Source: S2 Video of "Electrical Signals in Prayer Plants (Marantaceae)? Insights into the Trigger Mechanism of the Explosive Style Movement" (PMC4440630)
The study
In prayer plant flowers the style is held inside a hooded staminode, and when a pollinator deflects the staminode's trigger appendage the style curls up rapidly. The authors test whether this release is electrophysiological or mechanical, using mechanical, chemical and electrical stimuli and extracellular voltage recordings.

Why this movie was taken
It is the chemical stimulation test in Goeppertia bachemiana. Chloroform was chosen because it acts on membranes. The isolated style and hooded staminode are fixed in a chamber and a droplet is put on the upper surface of the style, close to the trigger appendage. A microelectrode inserted slightly into the style's upper epidermal layer, proximal to the bending tissue, records extracellular voltage against a reference at the ovary side. The round field is the dissecting microscope view, with a ruler at right (spacing not stated). The squared paper at the bottom is the chart recorder, filmed by a second camera; its blue line is the voltage trace. No fluorescent marker; time and voltage scales not given.

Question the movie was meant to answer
What, if anything, do the style and the extracellular voltage do after the droplet is applied, and how are they related in time?

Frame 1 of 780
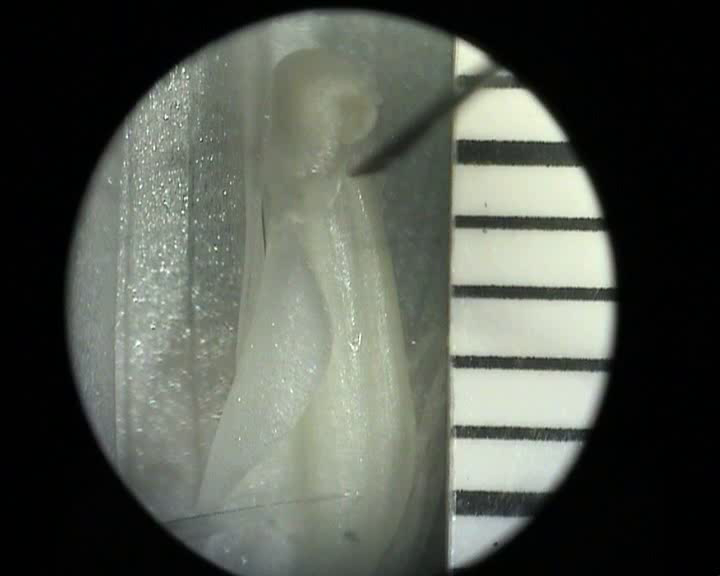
This is a one-shot pollination device, still armed. The style is held almost straight against the hooded staminode, with the rounded, bent head at the distal end and no curl in the shaft below it. The translucent sheet flanking the shaft is probably part of the staminode.

In an intact flower, a pollinator deflects the trigger appendage and the style snaps into a curl. In Marantaceae generally, this scrapes incoming pollen into the stigmatic cavity and places the flower's own pollen on the visitor, and the style cannot be reset. The energy must therefore already be stored, whether as elastic tension between style and hood, as turgor in the bending tissue, or both. What is disputed is the release: a membrane signal that prompts the cells to shift ions and water, or simply a mechanical hold being lost.

Chloroform probes this by disordering membranes without pushing the trigger. Leaking cells should lose ions and turgor, which could shift the extracellular voltage whether or not the style moves, so the order of events matters.

The dark tool near the head is probably the droplet applicator, and the fine line across the proximal style probably the recording electrode. No droplet is evident and the chart is not yet in view, so the resting voltage cannot be read.

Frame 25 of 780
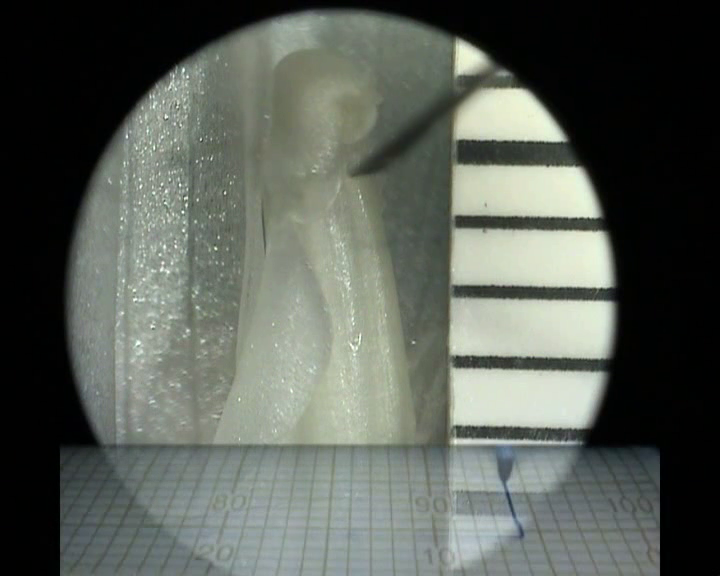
The style is still armed, and its membranes appear electrically quiet. Head, shaft and staminode keep the same shape and position, so the stored curl remains held and the bending tissue has not visibly shortened on one side or lengthened on the other. No droplet is visible on the style's upper surface, so this stretch is best read as the period before treatment.

The chart has now faded in, and the short voltage trace behind the pen runs roughly along the obliquely viewed grid lines. Its slant is therefore mostly the camera angle, and the style's extracellular potential is probably near a steady baseline, with no abrupt deflection. That suggests any disturbance from inserting the electrode has settled, although so little trace is too short to rule out slow drift. The pen sits a little above 90 on the chart's scale, but without a calibration that cannot be turned into millivolts. This is the reference against which any chloroform response must be judged.

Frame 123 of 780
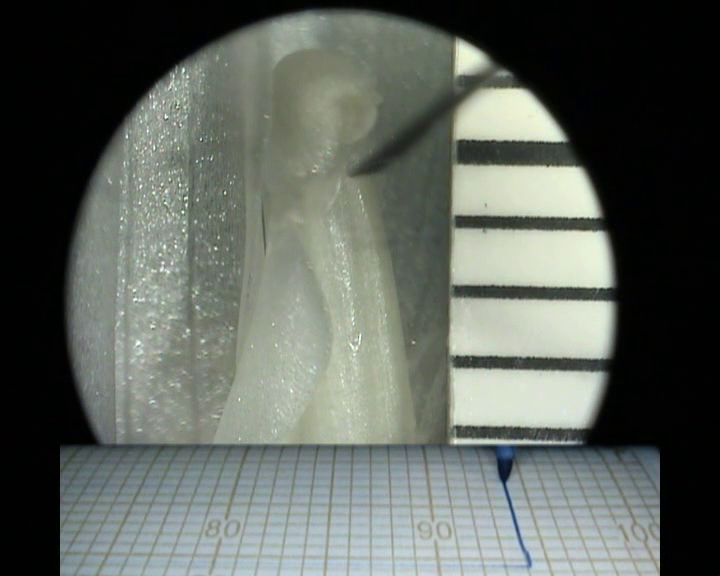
The style remains armed and electrically quiet. Head, shaft and staminode hold their positions, with no curl beginning and no droplet visible on the upper surface, so this still appears to be the pre-treatment period. As the chart advances, the pen stays at the same level and the lengthening trace follows the slanting grid lines. This strengthens the case for a steady extracellular potential, with no large spontaneous voltage change near the electrode.

The start of that trace is a small hook joined to a faint line running in from lower numbers, so the pen moved across quickly before settling. That was probably electrode placement or recorder adjustment, since the style shows no accompanying movement, but its cause was not filmed.

The proximal style, where the probable recording electrode crossed it, now lies behind the chart inset. The electrode's contact with the tissue therefore cannot be watched from here on, which limits how well a true membrane response can be separated from a disturbed contact.

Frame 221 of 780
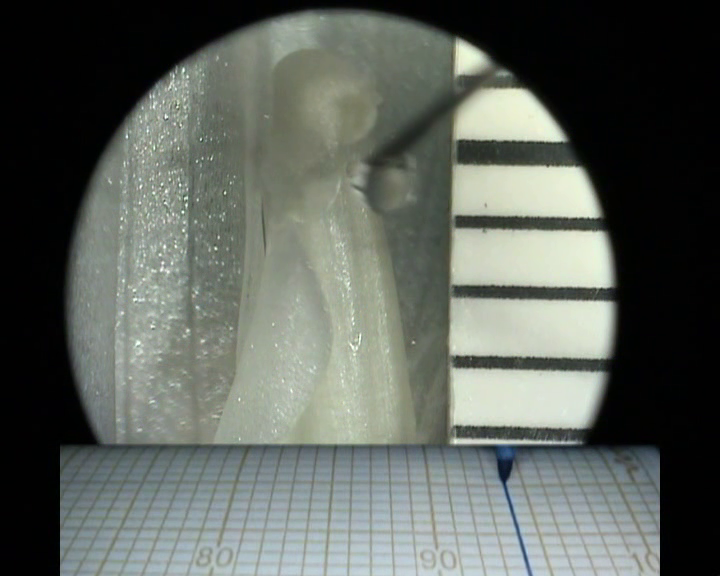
The style has now met the chloroform but stays armed, and its extracellular voltage has not visibly responded. A clear droplet emerges at the tip of the dark tool between frames 191 and 195 and enlarges to frame 221, lying against the style just below the head. The tool is therefore the applicator.

The bright texture just below the head fades between about 207 and 221, so liquid has probably begun to wet that surface rather than only hanging from the tool. Head, shaft and staminode keep their shape, so arrival of the liquid, with whatever slight push it gives, has not released the curl. The pen holds its level and the trace still follows the slanting grid lines, with the earlier hook now gone off the chart.

Chloroform probably has to cross the cuticle before it can disorder epidermal membranes, and any leak must then spread to the electrode, which sits more proximally. A short silence is thus expected and does not yet show insensitivity. How far toward the electrode the wetting reaches is unclear.

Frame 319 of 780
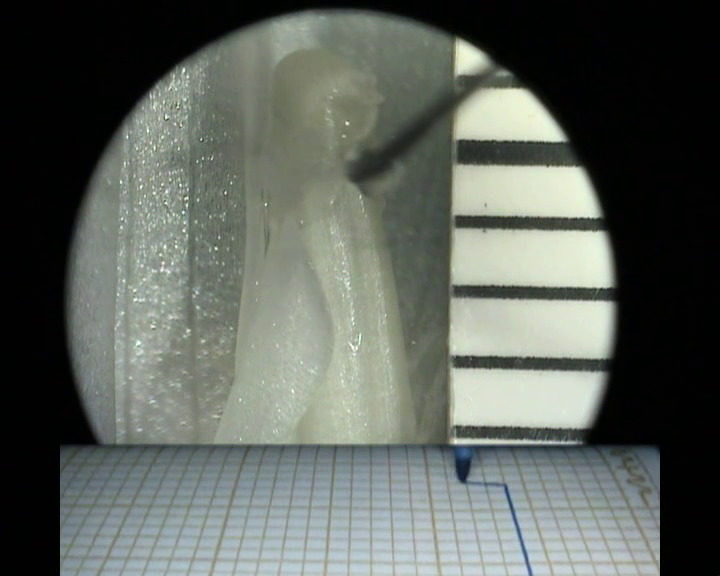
The style's extracellular voltage now shifts while the style itself stays armed. The droplet, already touching the surface just below the head, grows until about frame 289 and then spreads abruptly by 293, leaving fresh glints on the head and, soon after, along the staminode's edge. The pen holds baseline through 299, so the voltage responds some ten frames after the liquid spreads but about a hundred after first contact. What mattered was therefore probably chloroform reaching more of the upper surface, closer to the electrode, rather than the first touch.

The pen leaves baseline at about 301 to 303 and by 319 has moved about two chart units toward lower numbers. It goes in three jumps with slight backward steps near 307 and 315, as if successive patches of epidermis were affected. A second, smaller droplet forms at the applicator from about 305 and may feed this. Chloroform has probably begun disordering epidermal membranes, letting ions leak and cells depolarise. Liquid altering the electrode's electrical contact could also contribute, and polarity is unknown.

Shaft and head show no curl, so a voltage change of this size has not, so far, released the movement.

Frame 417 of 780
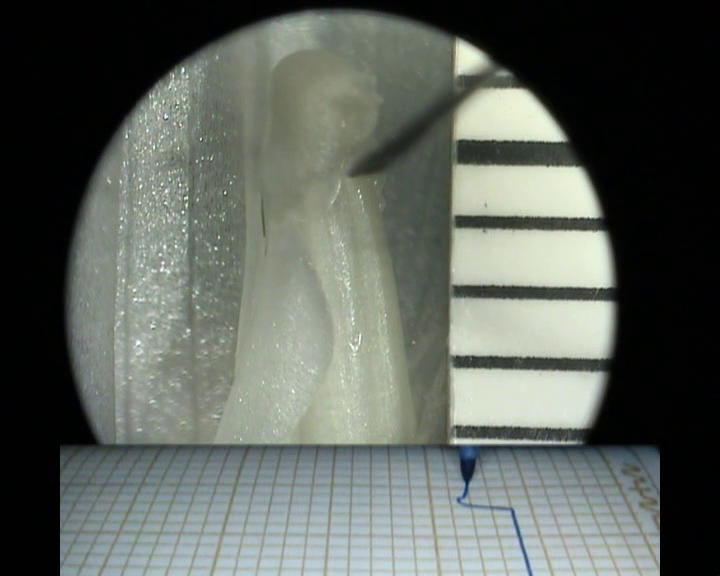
The style's extracellular voltage has passed its extreme and is partly recovering, while the style stays armed. The second, smaller droplet leaves the applicator by about frame 323 as the pen completes its last large jump. The pen then eases to its extreme by about 335, two and a half chart units from baseline, stays there until 347 and turns back at 349. Its return slows and recovers only about a quarter of the excursion, against grid lines that slant the other way, so it is a genuine voltage change.

A fast deflection with a slow, incomplete return suits chloroform-damaged cells that have lost ions and depolarised, with pumps or ion diffusion perhaps restoring a little. It does not so far resemble a fully recovering action potential, though electrode contact settling as chloroform evaporates could also contribute.

Glints on the head fade, probably through spreading, uptake or evaporation. The shaft does not curl, even though the electrical peak has passed. That weakens the idea that depolarisation alone releases the style, although delayed turgor loss remains possible.

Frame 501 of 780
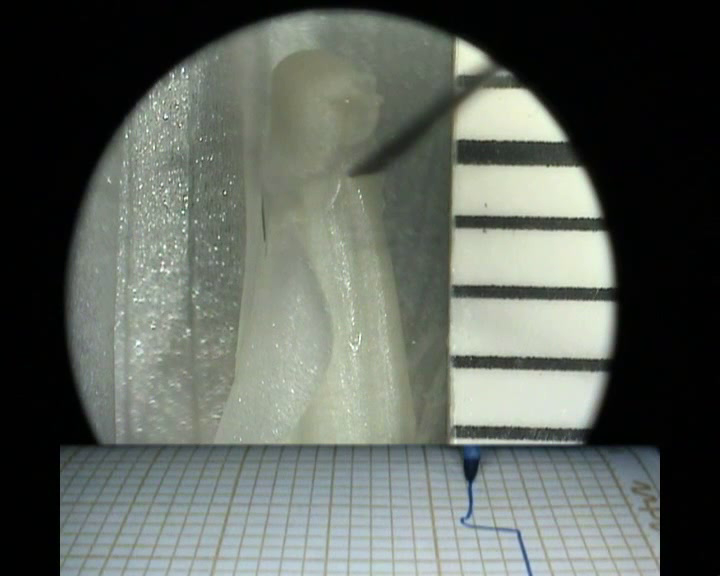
The style's extracellular voltage continues its slow, incomplete recovery while the style stays armed. The pen creeps steadily back toward higher numbers, but it has made up only about a third of the excursion and still sits nearly two chart units from the extrapolated baseline. There is no second deflection.

The very fast onset followed by this sluggish tail fits cells that lost membrane polarisation quickly and can only partly restore it, probably through surviving pumps, ion redistribution or chloroform leaving the tissue. The recovery alone cannot separate these from slow drift at the electrode contact.

The wet sheen below the head thins further, consistent with the liquid evaporating or soaking in. Head and shaft keep their shape, with no bending below the head. A turgor-driven release lagging the voltage shift therefore becomes less likely, though not excluded. So far the electrical change and the movement are separable, which fits a mechanically held style better than one fired by depolarisation.

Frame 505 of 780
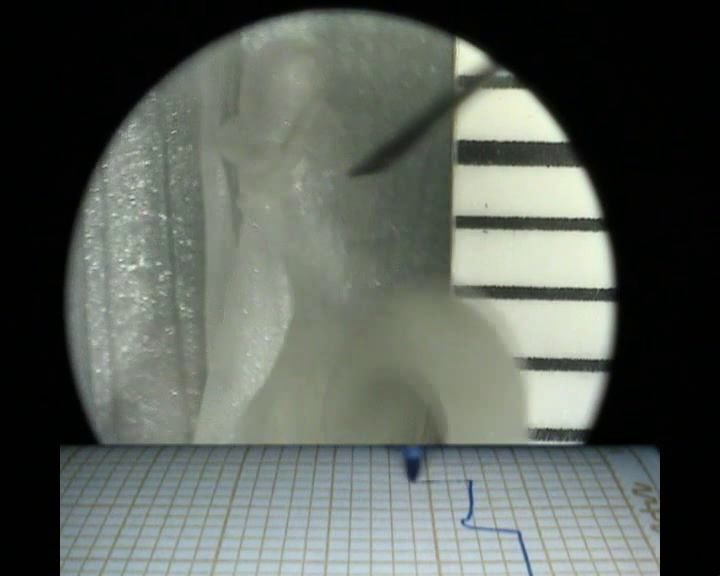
The style fires: its stored curl is released almost at once. The shaft is straight at frame 501, 503 mixes the straight style with a faint image of it already flung aside, and by 505 it is a thick, out-of-focus arch doubled back toward its base, leaving the distal hood behind and no longer covered by the head. The staminode swings sideways, but the glistening surface beside it moves about as far, so this is largely the flower preparation rocking and says little about how style and staminode were pressing on each other.

This speed favours release of elastic energy over fresh water movement; in this species, histology points to an elastically stretched upper epidermis as the fast component (PMC6309734). The applicator does not move, so chloroform probably weakened the turgor or stiffness of the holding tissue until the latch slipped.

The pen is still in place at 503, then by 505 has jumped about three chart units in the same direction as before. This second deflection therefore accompanies or just follows movement, and could come from deformed cells or a jerked electrode; pen lag and separate cameras limit finer ordering.

My lean against a delayed turgor-linked release was premature, but the first deflection, some 200 frames earlier, clearly did not fire the style immediately.

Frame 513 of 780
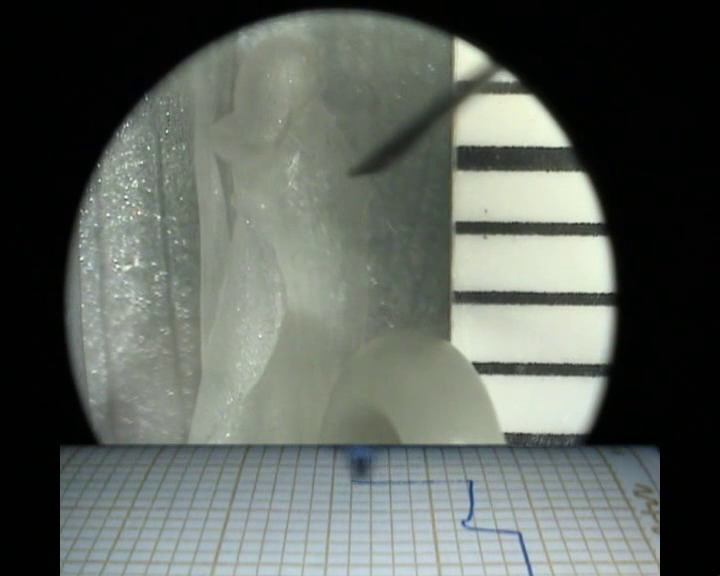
The style has nearly finished its curl, while the extracellular voltage is close to its largest departure from baseline. The arch tightens most between 505 and 509, more than the jolt of the preparation explains, then by ever smaller amounts to 513. A fast release tapering off suits tissue discharging stored elastic energy as it approaches its relaxed curvature. In this species, cells on the lower side also take up water after release (PMC6309734), so the slower tail could include some water movement, or simply damping.

The pen does not travel smoothly. It wavers at about three to four units between 505 and 511, partly stepping back, then makes a second jump to nearly six by 513, more than twice the first deflection. About half of the voltage change therefore appears after most of the bending. That weakens it as the trigger and fits a consequence of movement, such as stretched or compressed cells leaking ions. But the curl probably also disturbed the electrode near the bending tissue, which would suit the wavering, and recorder lag could account for some of the delay.

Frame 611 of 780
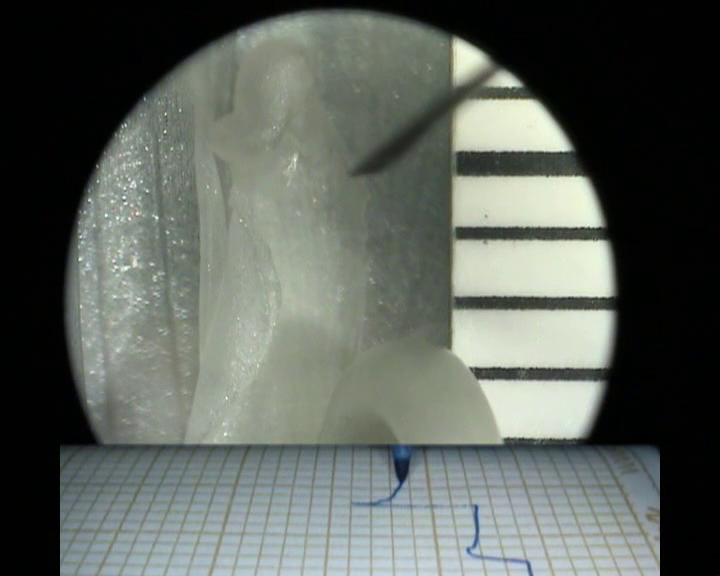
The style stays locked in its curl while its extracellular voltage begins to recover, so the spent posture does not follow the voltage. The small shift of the arch toward the base mostly matches a shift of the ruler, leaving at most slight settling. That fits tissue already near its relaxed curvature, needing no sustained electrical drive.

The pen reaches its extreme at about 515, six chart units from its pre-firing level. It regains roughly a quarter of that by frame 529, then slows, reaching about two-fifths by 611.

This fast fall and decelerating, incomplete return resembles the first deflection, although that one came without movement. Cells deformed by the curl may have leaked ions and be partly restoring their gradients, but a displaced electrode re-equilibrating would give a similar tail. The voltage shape alone therefore cannot identify an excitable signal.

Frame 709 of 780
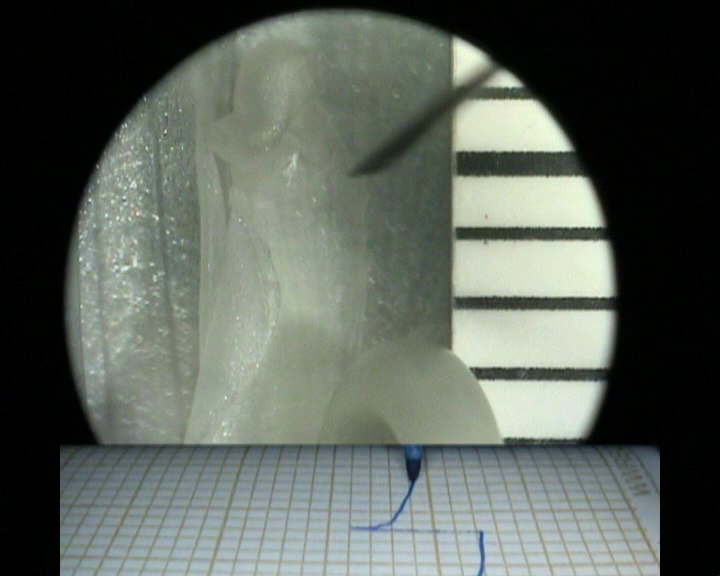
The style's extracellular voltage keeps recovering, but its posture can be followed for only the first part of this stretch. The arch keeps its outline until about frame 647, with no uncurling and no further tightening, so the bending tissue has probably reached a stable mechanical equilibrium. From about 650 the microscope view is a held still picture while the chart runs on, so the unchanged arch at 709 is not evidence that the curl persisted. Where both can be read, the voltage returns without the curl relaxing, which gives no support to a curl that needs sustained depolarisation.

The pen drifts toward higher numbers, raising the recovery from about two-fifths to roughly half of the second deflection, more slowly than just after the peak. It remains about three chart units from its pre-firing level and farther from the untreated baseline, because the first deflection had not fully recovered either. Surviving cells are possibly re-establishing ion gradients, but a shifted electrode settling into new contact would give the same tail. The trace offers no third deflection or repetitive firing.

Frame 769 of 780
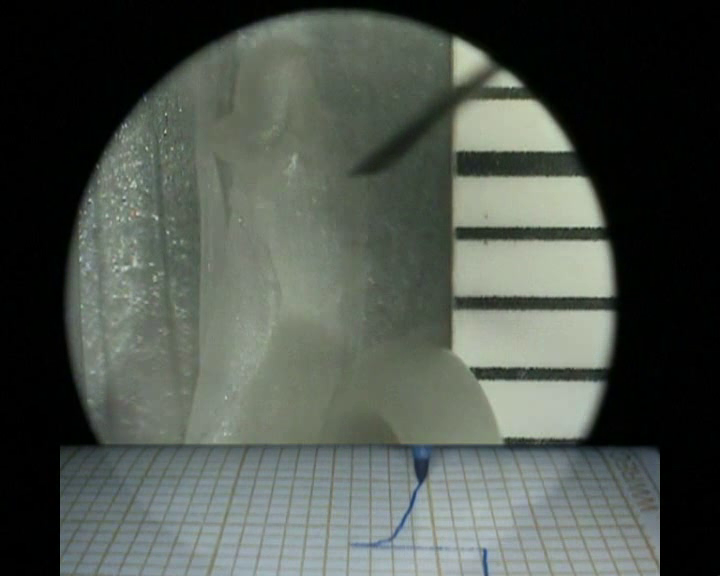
The style's extracellular voltage keeps recovering at a slow and roughly steady pace, while the style itself can no longer be watched. The microscope view is still the held picture, so its unchanged arch says nothing new about the curl, and the loss of detail in the staminode at frame 769 is the movie fading out, not a tissue change. The pen creeps from about half to a little under three-fifths of the second deflection regained, leaving roughly two and a half chart units, with no new deflection. It advances slightly faster around 735 to 747, so the return is not simply dying away. Slow ion redistribution in damaged cells or electrode drift would both fit.

Even where the curl was seen to persist as voltage recovered, that argues only against electrical maintenance of the posture, not against electrical triggering.

The evidence on triggering is the order of events. Chloroform was followed by a voltage shift without movement, then much later by the curl, with about half of the larger shift recorded after most of the bending. This favours mechanical release, probably after chloroform weakened the tissue, but one trial cannot exclude a slow membrane-to-turgor link.

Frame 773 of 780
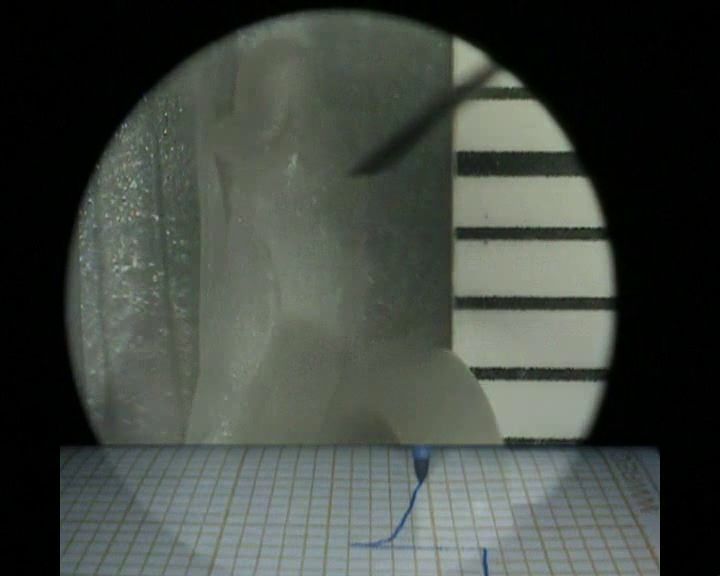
The style's extracellular voltage does not visibly change over these four frames, and its curl cannot be judged because the microscope view is a held still. The dimming now reaches the ruler and chart as well, which confirms that the movie is fading out and the tissue is not altering.

The chart still carries the whole second deflection. The short stretch of trace left from before firing shows no obvious ramp leading into the step, which then runs almost straight across the paper before the slow, partial return. A gradual voltage build-up just before the curl is therefore not apparent at this electrode, in keeping with a holding tissue that gave way mechanically. A local membrane change in cells farther from the electrode could still have gone unrecorded. The record ends with the voltage only partly recovered.

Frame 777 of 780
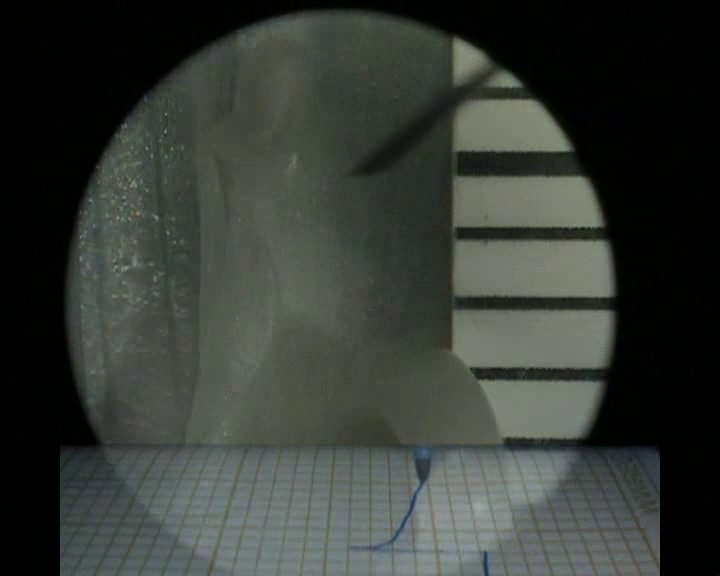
The style's extracellular voltage shows no new event, and nothing further can be learned about its curl. The arch belongs to the held still picture, and the head and staminode lose contrast along with everything else in the field, so this is the fade-out and not clearing or collapse of tissue.

The chart has advanced slightly and the pen is a hair farther toward higher numbers, about a twentieth of a chart unit. That is in line with the same slow recovery, but too small to mean more over four frames.

The stronger evidence on triggering remains the earlier chloroform-linked deflection, which passed its peak and partly recovered while the style was still armed.

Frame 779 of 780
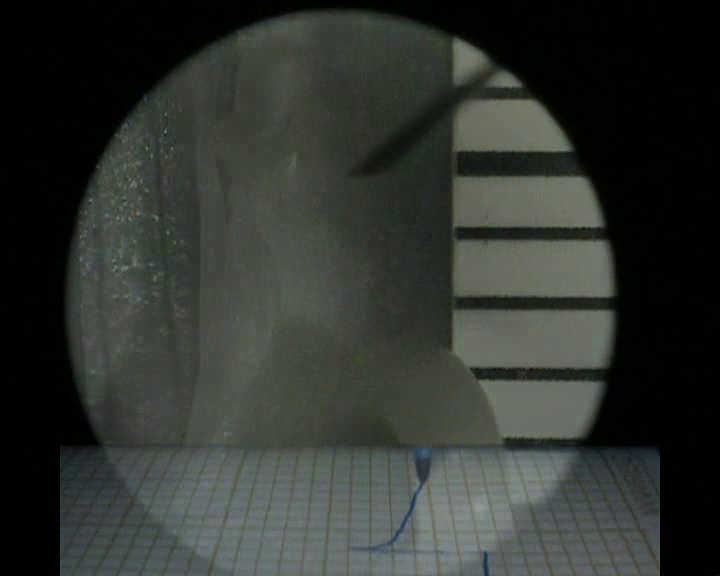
The style's extracellular voltage does not visibly change over these last two frames, which is expected when recovery is this slow. The continued dimming affects tissue and ruler alike and is only the fade-out, and the arch is still the held picture.

The chart therefore ends with a voltage that has only partly recovered, after a style last seen live in its spent, mechanically settled curl. Chloroform-affected or deformed cells may still be restoring their ion gradients, but electrode drift remains an equal possibility. This single trial shows that a voltage deflection can occur without immediate movement; it does not show what finally released the style. Comparing the second deflection with one recorded during purely mechanical release in the same species would help test whether it comes from bending rather than from chloroform.

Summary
The style is a one-shot device: it is held straight in the hooded staminode with energy stored for a curl. Times are frame numbers, since no timescale is given. The style stayed armed and its extracellular voltage stayed at baseline (frames 25–299). A chloroform droplet appeared at 191–195, touched the surface below the head and spread abruptly at 289–293. The voltage began to shift at 301–303, moved in three jumps while a smaller second droplet formed and merged (about 305–323), reached an extreme of two and a half chart units at 335–347, and recovered about a third by 501, all without visible bending. Chloroform probably made membranes leaky, though wetting of the electrode could contribute.

The style fired between 501 and 505, and tightened with a tapering tail to about 513–517. It stayed curled until about 647, after which the microscope view is a held still. A second deflection began as it moved, wavered at three to four units, reached six at 515, and had recovered a little under three-fifths by 769. The fast release suggests stored elastic energy, with the latch probably weakened by chloroform; histology in this species supports an elastic upper epidermis plus water uptake below (PMC6309734). The final frames are only a fade-out.

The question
The movie answers this partly. The response and its order are clear: the droplet spreads (289–293), voltage shifts without movement (301–347), and about 200 frames after that shift begins the style curls (501–505). A larger deflection starts during or just after the curl, and about half of it is recorded after most of the bending (505–515). The first deflection therefore did not release the style immediately, and the second looks more like a consequence of movement, which favours mechanical release. The companion movies agree in part: a Donax style released through its trigger without chloroform (S1) also gives a large deflection at release, with the pen moving a frame or two before the style is seen to move, and a narcotised Goeppertia style freed by removing the hood (S4) gives one just after. The trigger itself remains unresolved. Pen lag, separate cameras, electrode disturbance, a single trial and no solvent-free droplet control leave a slow membrane-to-turgor route possible.

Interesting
1. Recovery from the second deflection has two phases: about a quarter returns by 529, then the rest creeps back at a roughly steady pace (trace at 769). This could be rapid ion redistribution followed by pumping in surviving cells, or an electrode resettling. My confidence is high for the shape and low for the cause. Test with pump inhibitors, dead tissue and deliberate electrode displacement.

2. The style stayed straight long after the first deflection, then released with no measurable preceding creep. The holding tissue may soften gradually to a threshold. I am confident of the delay, less so of softening. Chloroform on the Donax style in S3 did not release it, so the effect may depend on species, dose or site. Test by varying dose, using isotonic and hypertonic droplets, and measuring stiffness and holding force.

3. The first deflection came about a hundred frames after first contact but only about ten after the liquid spread, and in jumps with small returns (303–321). Successive patches of epidermis may have been reached, or the liquid may have altered the electrode contact in stages. My confidence is high for the timing and low for the cause. Test with dyed droplets, a water droplet and electrodes at several distances.

